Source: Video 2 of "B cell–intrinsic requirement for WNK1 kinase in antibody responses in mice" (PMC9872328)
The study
The authors delete the kinase WNK1 in mouse B cells (floxed Wnk1 with a tamoxifen-inducible Cre, in bone marrow chimeras) and test what it does in B cell adhesion, migration, activation and antibody responses.

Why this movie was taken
It compares naive B cells of two genotypes inside the same tissue. Splenic B cells from control (white) and WNK1-deficient (blue) mice were labelled with two different dyes, mixed 1:1 and injected intravenously into normal C57BL/6J mice. 24 h later the popliteal lymph node was surgically exposed in the living mouse and its B cell follicles were filmed by two-photon microscopy. Colours mark genotype only; they are not activity reporters. Single panel: a 3D rendering of the imaged volume in a grid frame, from z-stacks with 4 µm spacing over a field stated as 250 × 250 µm. One frame every 20 s; the printed clock (h:min:s) runs from 0 to 20 min. Scale bar 20 µm.

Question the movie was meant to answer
How do control and WNK1-deficient B cells behave within lymph node follicles, and does their movement differ in any way?

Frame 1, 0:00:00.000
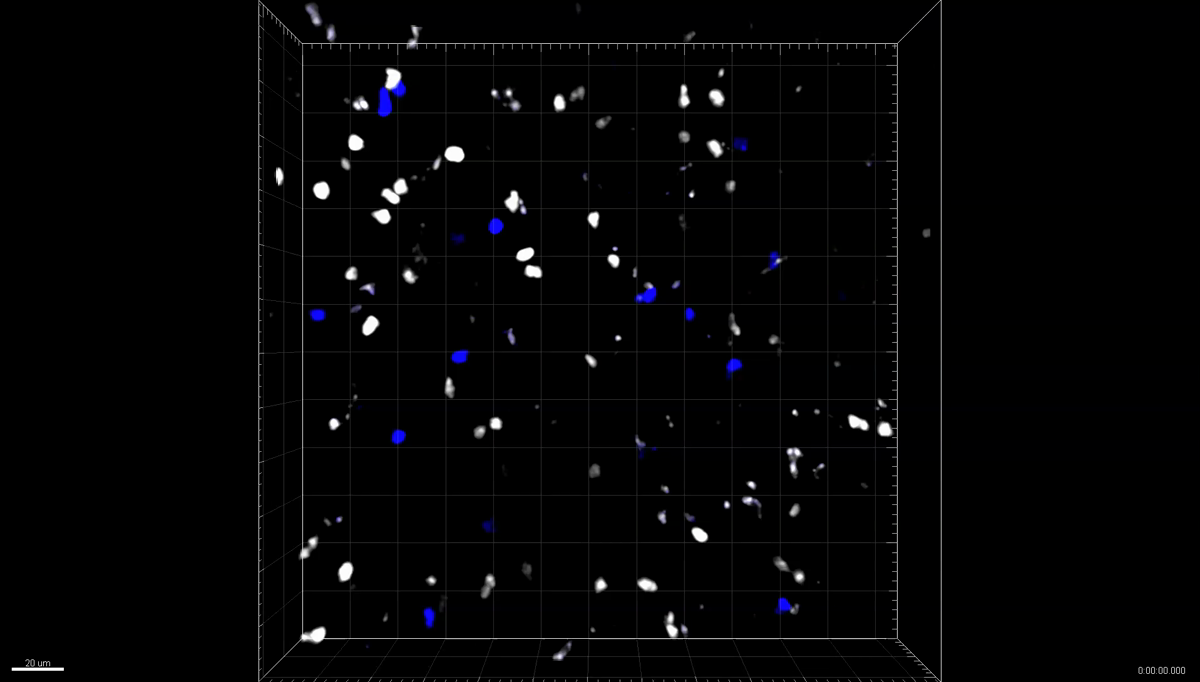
The system is a living lymph node follicle, densely packed with host B cells and stromal cells that carry no dye, so the dark space between labelled cells is really crowded tissue. Naive B cells normally leave blood through high endothelial venules using selectin, chemokine receptors and integrin LFA-1. They then crawl in an amoeboid way over the stromal network, guided largely by CXCL13 acting on CXCR5, as they search for antigen. In T cells, WNK1 restrains integrin adhesion and supports chemokine-driven migration, partly through the OXSR1/STK39 kinases that regulate ion transport. The experiment asks whether B cells need it to move here, with control cells as neighbours in the same environment.

At time zero, both genotypes are inside the imaged volume and intermingled, so WNK1 loss does not abolish entry into the node. Control cells clearly outnumber the dozen or so distinct WNK1-deficient cells despite the 1:1 injection. Poorer homing could explain this, but so could survival, dye detection or local sampling. Many control cells are oval or elongated, as crawling lymphocytes often are; several WNK1-deficient cells look compact and rounder, though some are stretched. Small, faint fragments may be debris or autofluorescent host cells. Shape alone cannot establish speed.

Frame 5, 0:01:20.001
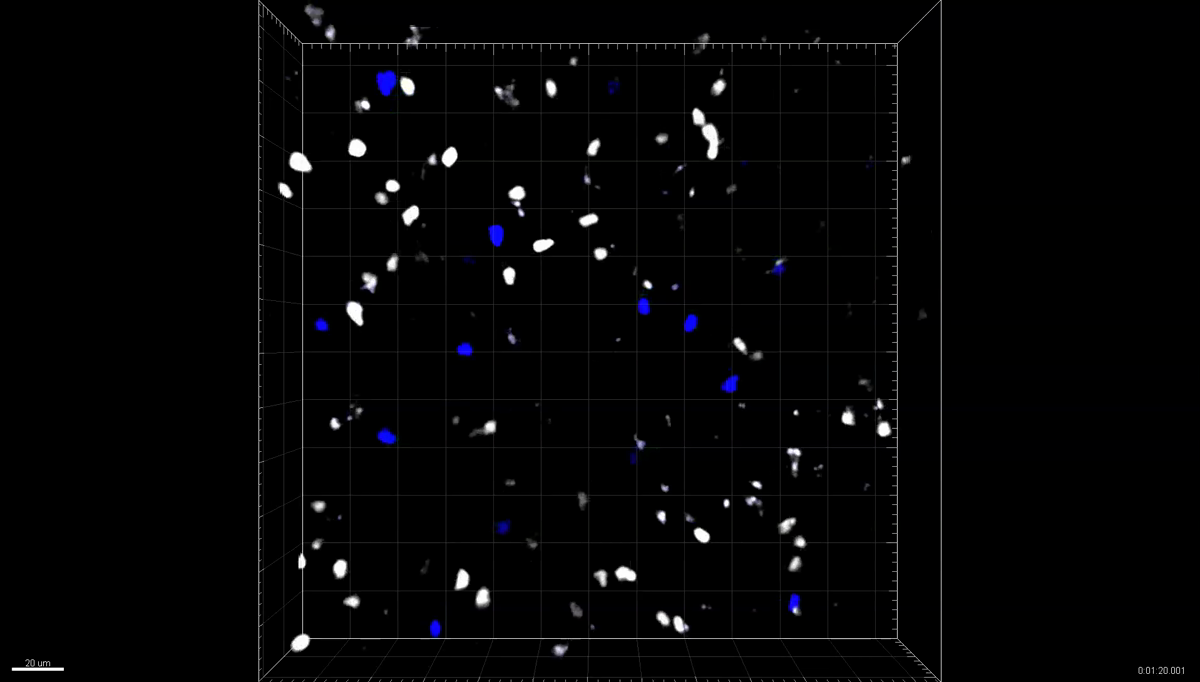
Both genotypes are alive and motile, but over these 80 s many control B cells crawl farther than most of their WNK1-deficient neighbours. Several controls shift roughly 8–14 µm, about a cell length or more: two that began side by side separate in different directions, and another near the edge of the volume keeps moving outward. Such divergent paths fit individual searching rather than tissue drift. Most trackable WNK1-deficient cells are displaced only about 3–7 µm, though they change outline between round and elongated, so their cortex still remodels. They are slow rather than paralysed.

A plausible explanation is weaker coupling of CXCR5 signalling to forward protrusion, or excess integrin adhesion, but dye labels report neither. The contrast is not absolute: some controls barely move, and one of two adjoining WNK1-deficient cells travels farther until they overlap. Movement in depth is also poorly seen here, so the difference remains provisional.

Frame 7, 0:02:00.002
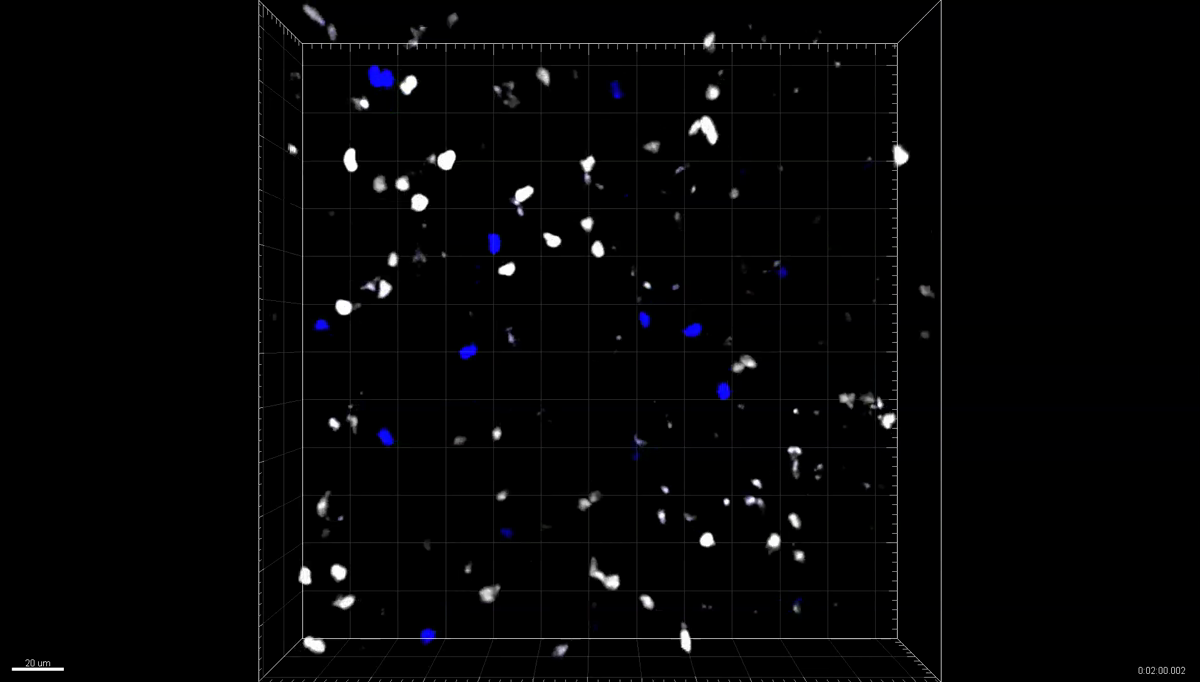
Both genotypes keep crawling, and the control B cells still reach the higher speeds, though the two groups overlap. Over these 40 s the fastest controls travel about 7–9 µm, near a cell length, and two neighbours near the lower edge of the volume move apart. Other controls shift only 1–5 µm while changing between long and rounded outlines, consistent with the stop-and-go crawling known for naive B cells. Most WNK1-deficient cells move 0–4 µm, and two barely shift; one covers about 5 µm, overlapping the slower controls.

The overlapping WNK1-deficient pair is two-lobed again, so nothing here suggests fusion or durable attachment. Some cells of both genotypes fade or brighten, probably as they cross the volume's depth limits, so lateral displacement underestimates some paths. Since slow and fast cells share the same tissue, a cell-intrinsic migration defect remains plausible. Whether reduced protrusion or slower detachment limits the WNK1-deficient cells cannot be told here.

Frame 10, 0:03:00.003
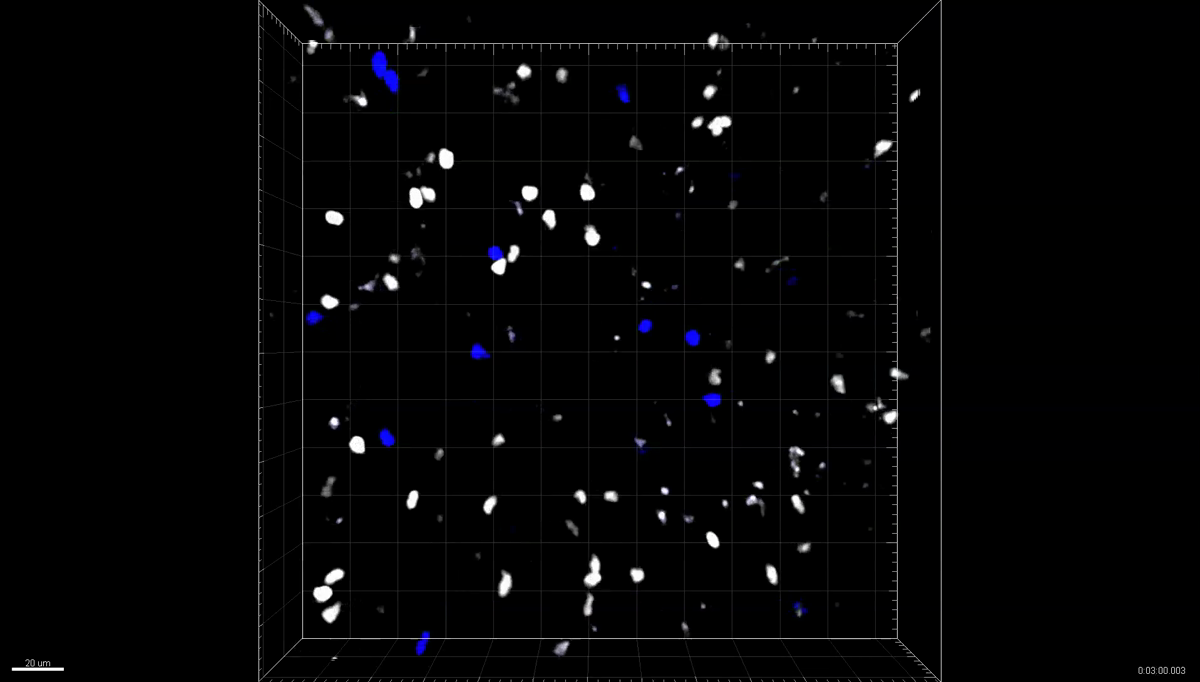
Control B cells continue to search independently and usually faster than their WNK1-deficient neighbours. Over this minute the quicker controls cover about 8–12 µm, and two that began side by side in mid-follicle crawl off in opposite directions, about 10 µm each. Such divergence in one patch of tissue argues against drift. Control speed still varies: one large, rounded cell barely moves.

Most trackable WNK1-deficient cells shift only about 2–6 µm, and one stays nearly in place. Yet they still change shape: one forms a small point on the side toward which it has moved, and the adjoining pair stretches out. Polarised protrusion therefore probably survives, and the cells advance on it more slowly than controls, whether from weak chemokine drive or slow detachment.

Two control B cells come to lie against one slow WNK1-deficient cell, but the projection cannot prove contact. Other controls appear or fade, probably by crossing in depth, so these paths remain minimum estimates.

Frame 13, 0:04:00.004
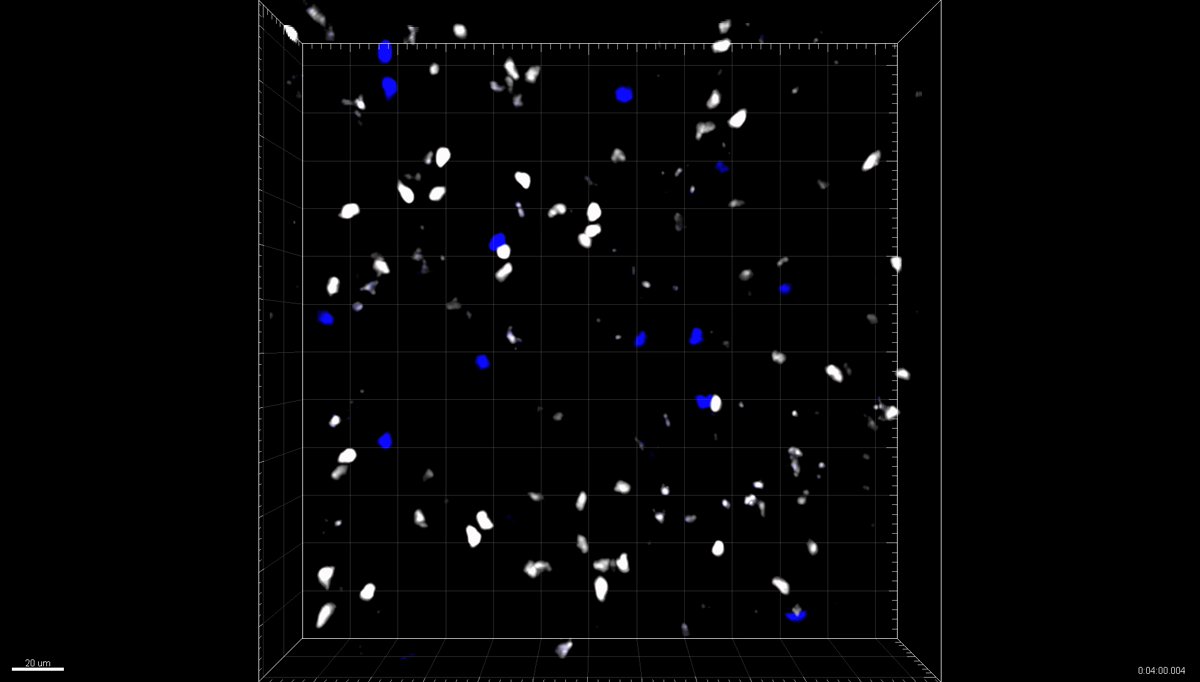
The control B cells still search faster on the whole, but this minute narrows the gap. Most of the quicker ones crawl about 6–10 µm, and one in the lower follicle covers roughly 13 µm on a steady course. WNK1-deficient cells mostly shift 0–6 µm: two hardly move, while several match the slower controls, so the defect looks partial.

The adjoining WNK1-deficient pair now comes clearly apart, mainly because the upper cell crawls about 5 µm away. These cells can therefore separate from a neighbour, though this does not test their grip on stroma.

One control stays beside the WNK1-deficient cell noted earlier as both advance, while its companion moves around them. Another control travels about 10 µm to meet a slower mutant. Shared stromal paths or chance crowding could explain both.

A WNK1-deficient cell at the lower edge disappears and two others brighten, probably through movement in depth, so some mutants travel farther than lateral displacement suggests.

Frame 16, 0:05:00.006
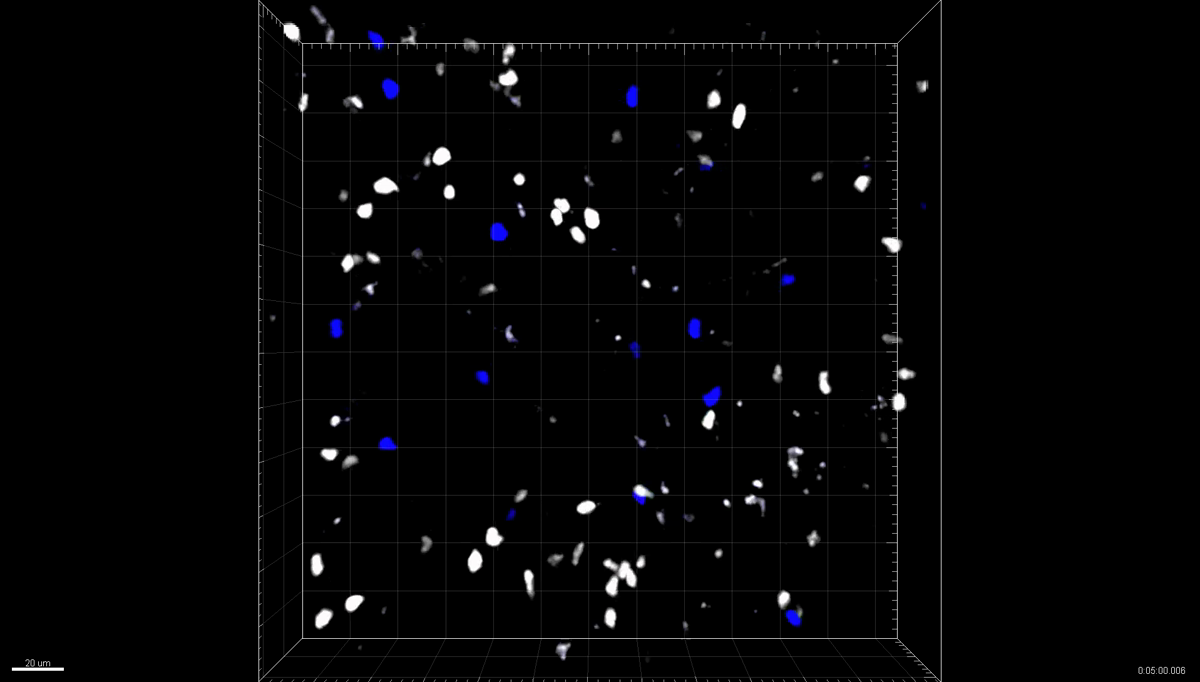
Control B cells still cover more ground: the quicker ones crawl about 7–11 µm this minute, while tracked WNK1-deficient cells shift 0–6 µm. Some controls also stall, so the difference lies in how fast the population moves, not in two separate classes of cell.

The close neighbours recorded a minute ago prove brief. One control crawls 6–7 µm away from its WNK1-deficient neighbour, which edges the other way. Beside the other mutant, one control shrinks from view, probably in depth, while its companion dims and crawls about 10 µm off. This favours chance encounters on shared paths over stable adhesion.

Among controls, two lower neighbours advance together by 7–10 µm, perhaps along one stromal route, while others group or part. One elongated control profile resolves into two, more likely overlapping cells separating than division of a naive cell.

WNK1-deficient cells lengthen, bilobe and round up with little net travel, so shape change continues without matching displacement. Another becomes visible beneath a moving control, probably by rising in depth.

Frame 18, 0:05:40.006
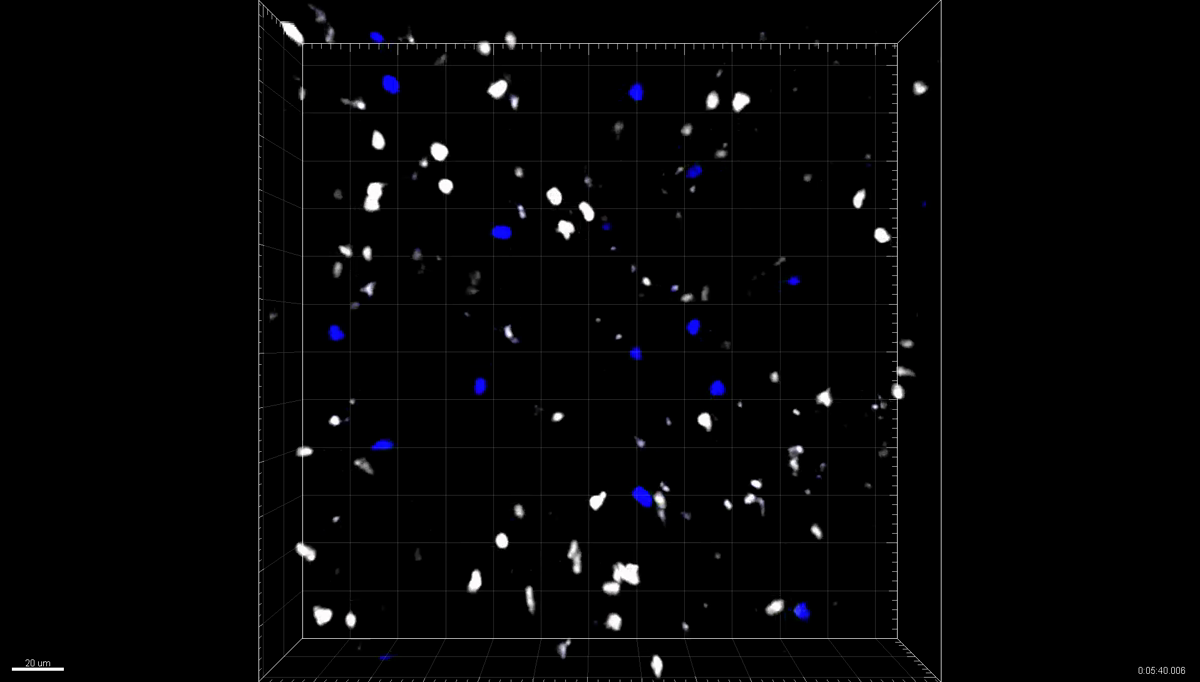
Control B cells keep searching faster, while WNK1-deficient cells change shape but advance little. In these 40 s many controls crawl about 5–8 µm, and one near the side of the volume covers about 10 µm. Most WNK1-deficient cells shift 0.5–4 µm, though one reaches about 5 µm; several switch between flattened and rounded forms almost in place. Controls reshape at least as much while they travel, so the active cortex is shared by both genotypes, and what the mutants lack is forward speed.

Two mixed pairs come apart. One control crawls about 7 µm off a WNK1-deficient cell that stays put and is now fully exposed, so masking by the control, besides the depth movement suggested earlier, may explain its emergence. Near the lower edge, a control and a mutant move about 4 µm in opposite directions, which suggests WNK1 loss does not lock a cell to its B cell neighbours.

Among controls, one leaves a mid-follicle group of four as two others overlap, consistent with crossing paths. Newly visible cells of both genotypes probably enter from depth or the edges.

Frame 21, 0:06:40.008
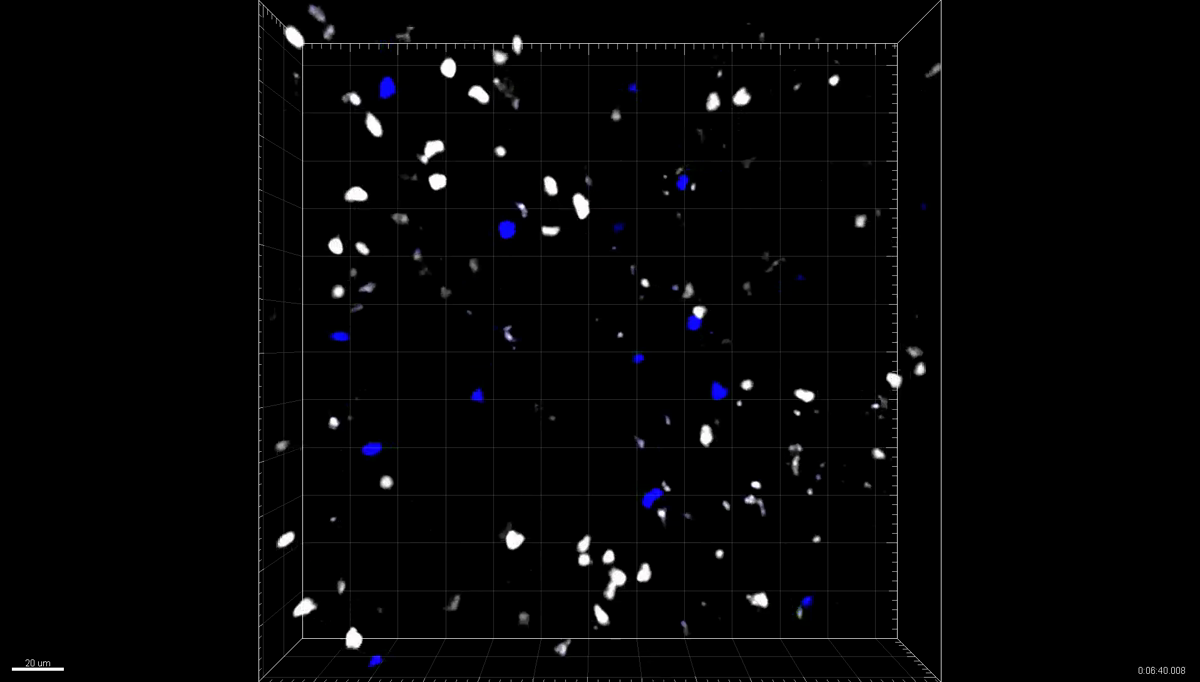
Control B cells keep exploring the follicle, while most WNK1-deficient cells gain little ground. Over this minute many controls crawl about 6–9 µm, and one that dims on the way covers about 12 µm. Most mutants shift only 1–5 µm, although one covers about 6 µm, so the defect still looks partial.

The controls' faster crawling also changes their neighbours more often. A two-lobed control profile resolves into two cells that leave in opposite directions, one dimming as it probably moves in depth. In mid-follicle, another irregular profile separates into two, and one part then merges with an adjacent control's outline. Such exchange favours overlapping cells over division or fusion.

One control brightens as it moves about 7 µm up against a WNK1-deficient cell that barely shifts, so the control's movement makes this encounter. Several mutants lengthen, bilobe or round up with little net travel; controls change outline too, so this reshaping belongs to crawling in general and does not itself explain the slowness. Others shrink or fade, probably in depth, which may hide some of their motion.

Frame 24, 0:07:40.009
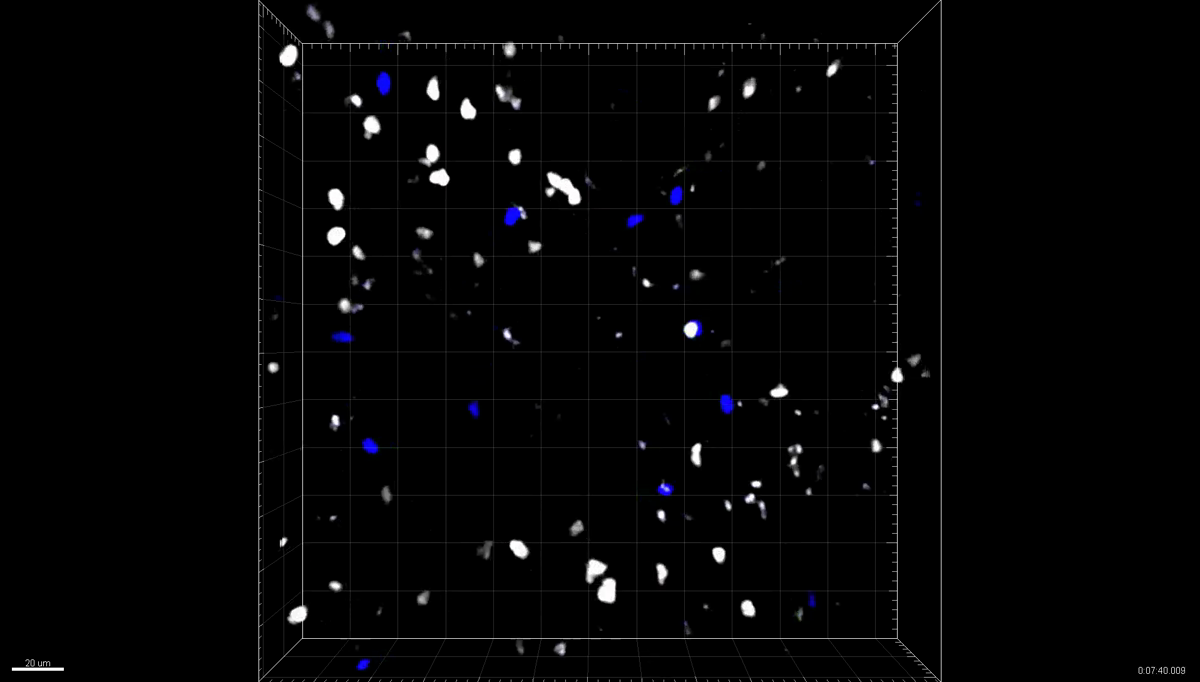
WNK1-deficient B cells gain more ground this minute, so the gap narrows without closing. Several shift about 5–7 µm, but others manage only 1–2 µm. The mid-follicle mutant bilobes, then gathers itself about 5 µm further on, so its shape change now yields some displacement. Loss of WNK1 therefore leaves a working crawling motor, which argues against lost contractility and fits a motor that simply drives the cell more slowly.

Control B cells still set the upper range: the quicker ones crawl about 8–10 µm, while two adjacent controls nearby barely move. Near the upper mid-follicle, two controls converge into one elongated profile as a third crawls about 9 µm away. The lower cluster also reorganises, with some cells overlapping and others leaving.

The control that reached a mutant earlier now passes across it, while the mutant hardly shifts; overlap in depth could produce this without contact. One mutant vanishes within 20 s and another brightens while moving about 7 µm, both probably crossing in depth.

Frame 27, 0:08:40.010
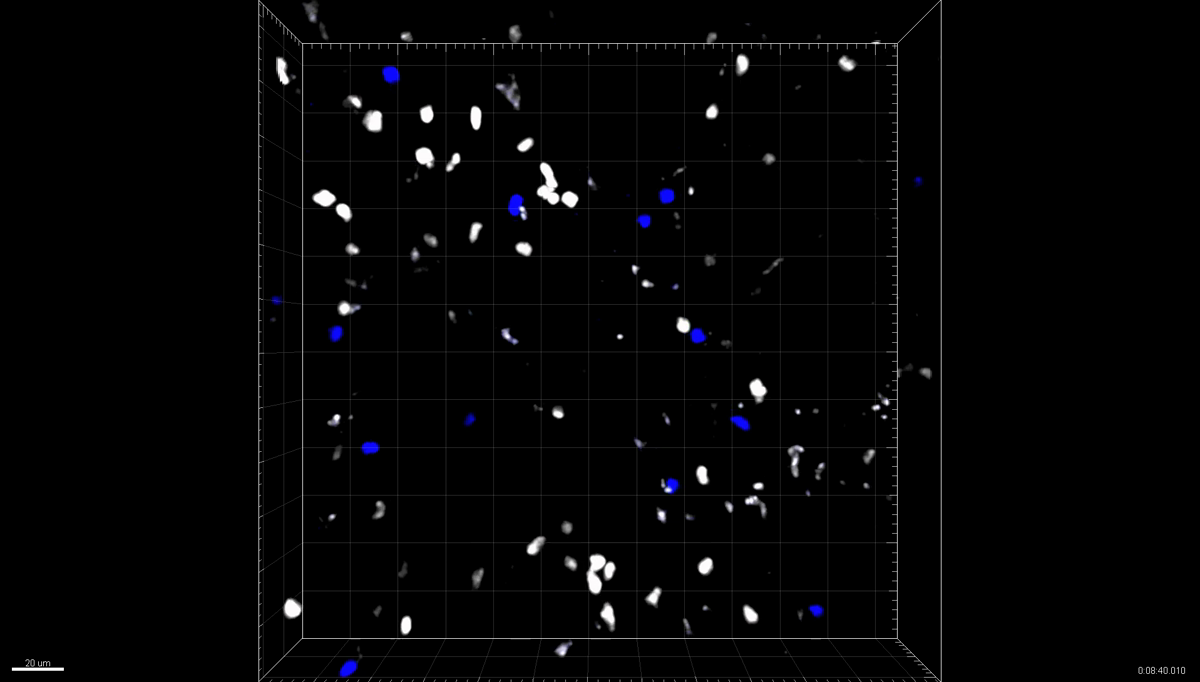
One WNK1-deficient B cell now sustains a directed run, while most others still lag behind the control B cells. It advances about 9 µm along a single heading, stretched along its path by the end, and keeps pace with a nearby control that covers about 8 µm. At least some cells lacking WNK1 can therefore hold polarity and traction for a minute and reach control-like speed. This may be the fast end of the mutants' range, although residual WNK1 in this cell could also explain it. Most other mutants shift about 1–5 µm, often just changing between lengthened and rounded forms.

Many controls crawl about 6–11 µm, though some move only 2–5 µm. The elongated upper mid-follicle profile partly resolves into separate cells, and the tight lower pair opens into four, again favouring overlap over division. The control that was crossing a mutant comes clear as the two edge apart, so their encounter was brief.

